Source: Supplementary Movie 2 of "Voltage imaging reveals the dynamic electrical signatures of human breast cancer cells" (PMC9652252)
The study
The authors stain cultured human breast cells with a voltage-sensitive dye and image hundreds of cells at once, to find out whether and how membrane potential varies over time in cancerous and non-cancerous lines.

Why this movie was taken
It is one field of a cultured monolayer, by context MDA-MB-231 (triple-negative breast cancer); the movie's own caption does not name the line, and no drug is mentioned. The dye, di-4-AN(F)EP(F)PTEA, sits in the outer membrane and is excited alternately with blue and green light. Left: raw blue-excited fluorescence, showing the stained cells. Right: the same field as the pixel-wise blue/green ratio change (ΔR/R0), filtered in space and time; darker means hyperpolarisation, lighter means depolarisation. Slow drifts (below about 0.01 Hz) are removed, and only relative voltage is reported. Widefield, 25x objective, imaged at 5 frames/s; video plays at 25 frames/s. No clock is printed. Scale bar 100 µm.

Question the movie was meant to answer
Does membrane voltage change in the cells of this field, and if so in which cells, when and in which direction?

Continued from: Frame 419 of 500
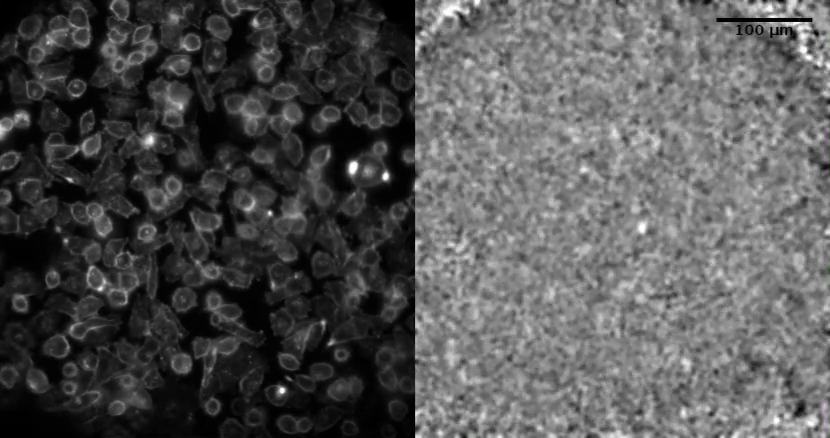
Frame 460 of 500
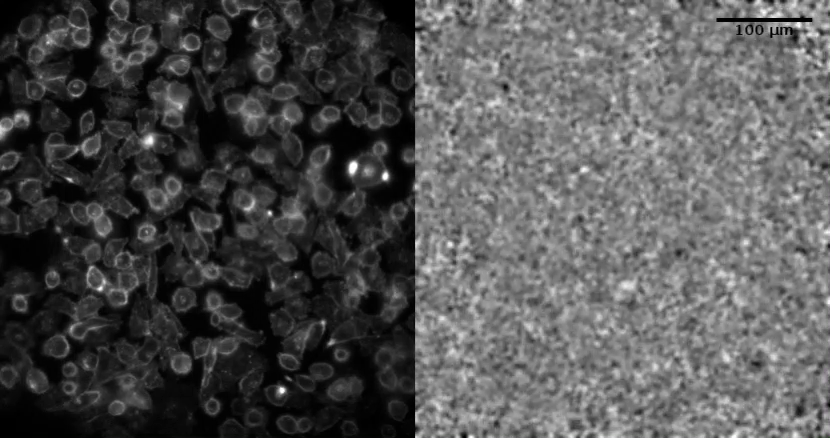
The layer stays electrically quiet for another 8 s or so, with no whole cell making a clear swing in either direction. The clustered responders have now been silent for nearly 50 s, so whatever triggered them has not returned at effective strength, and their K+ channels have probably kept their usual balance with inward leak. The weak darkening in the lower-right group breaks up without filling a cell, so it gives no support to the possible hyperpolarisation I raised.

The compact light spot in the central layer weakens by frames 433-439 and is gone by about 453, without ever taking a cell's outline; a shifting fragment still fits best. A paired light and dark streak at frame 439 also suggests brief movement, not voltage.

A light patch about 20 µm wide near a small rounded cell in the lower central layer shows at frames 439, 446 and 460. Slight depolarisation is possible, but the patch does not clearly match one cell, and the mottle is stronger across the field by frame 460, so weak swings are harder to exclude.

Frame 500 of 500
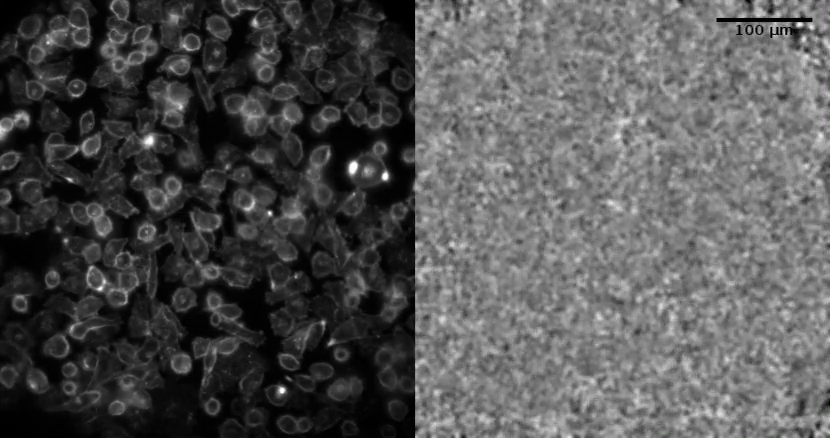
The layer ends the recording electrically quiet: over these last 8 s no whole cell leaves baseline, and the clustered responders have been silent for about 57 s. The light patch I noted near a small rounded cell in the lower central layer has lost its compact form by frame 467, so it gives no support for depolarisation. The mottle stays coarse until late in the interval, then eases in most of the field by 500 without following any cell, and the dark specks at the right edge and corner lie in weak border signal.

Over 100 s, then, voltage changed clearly in only a dozen or so cells, always as a hyperpolarisation lasting about 2-5 s: first in one pair of cells, and then in a sequence that spread as a sparse wave from the lower right across the layer. No depolarisation was convincing. Brief K+ channel opening on a fairly depolarised resting potential remains the likeliest mechanism, with Ca2+ as a plausible trigger, but this movie measures neither. Slow drifts or swings below the noise, which grew toward the end, could still have gone unseen.

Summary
Cells hold a membrane voltage set by ion gradients and the balance of open channels. In other work MDA-MB-231 cells rest fairly depolarised, at about -26 mV (PMC5522074) or -39 mV (PMC5336649), so opening K+ channels could make them briefly more negative. Over 100 s most of this layer stayed steady, apart from a few short hyperpolarisations.

Two rounded cells near the right edge went negative together from about 11 s and recovered by 16 s. From about 36.5 s a sparse wave of hyperpolarisation began at the lower-right border. Some ten cells there responded in overlapping sequence until about 43 s, the first near the border and later ones deeper in the layer. An intensely stained cell near the left edge (about 42.5-46 s) and a rounded cell in the upper cluster (about 43.5-48 s) came last and lay furthest away, so they probably belong to the same wave. Most cells were negative for 2-5 s. Afterwards the layer was quiet. Brief K+ channel opening, perhaps triggered by Ca2+, is the likeliest cause, but neither was measured.

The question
Yes, voltage changes, but only in a dozen or so of the couple of hundred cells, and every convincing change is a hyperpolarisation followed by recovery. The movie answers clearly that such events occur, when, and in which cells: the first pair (frames 54-81), the lower-right group (182-217, well shown at 198), the left-edge cell (213-229) and the upper-cluster cell (217-241). Dark patches matching stationary cells are the main evidence. It also shows that the later events spread: onset is later in cells further from the first responder (correlation 0.90 over 11 cells), at roughly 50 µm/s, with single cells between 20 and 80. The authors' caption describes a wave from lower right to upper left at about 27 µm/s, the same direction and order of speed. The movie answers only partly for depolarisation: no light patch held a cell outline, but small swings, slow drifts and noisy border cells could be missed, and noise grew toward the end. It gives no absolute voltages. The weak dark patch over one of the first pair (frames 329-380) and the recurring darkening at the rim of the lower-edge cells do not fit whole cells and remain unproven.

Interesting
First, the hyperpolarisation spreads across more than 300 µm in about 7 s yet recruits only scattered cells. That is too slow for electrical coupling. It is also fast for ATP simply diffusing from one point, which would typically carry only about 100 µm in that time, so relayed release, a Ca2+ wave, moving medium or a mechanical disturbance should be considered. Drifting light patches suggest that the medium was moving. In cultured lung and prostate cancer cells, injury-triggered Ca2+ waves need extracellular ATP (PMC2857883), and MDA-MB-231 cells raise Ca2+ when given ATP (PMC12071985). I am fairly sure of the spread, less sure that the two distant cells belong to it, and unsure of the cause. Longer recordings with shuffled-timing statistics, apyrase, purinergic blockers and controlled flow would test it.

Second, the weaker responders may reveal the time course best. The ring-shaped cell in the lower-right group falls within about 0.8 s and recovers over about 2.5 s, as if channels opened quickly and closed slowly while Ca2+ was cleared. The flat hold in the strongest cells cannot be used, because the ratio there reaches the limit of the display. I am moderately sure of the asymmetry in this one cell, though filtering may alter it. Unclipped ratio traces, simultaneous Ca2+ imaging and blockers of Ca2+-activated K+ channels would test it.

Third, the upper-cluster cell fired while touching neighbours stayed at baseline, suggesting weak electrical coupling and differing excitability. I am fairly sure of the observation in this one cell. Paired patch-clamp, gap-junction blockers and staining responders for K+ channels would test it.

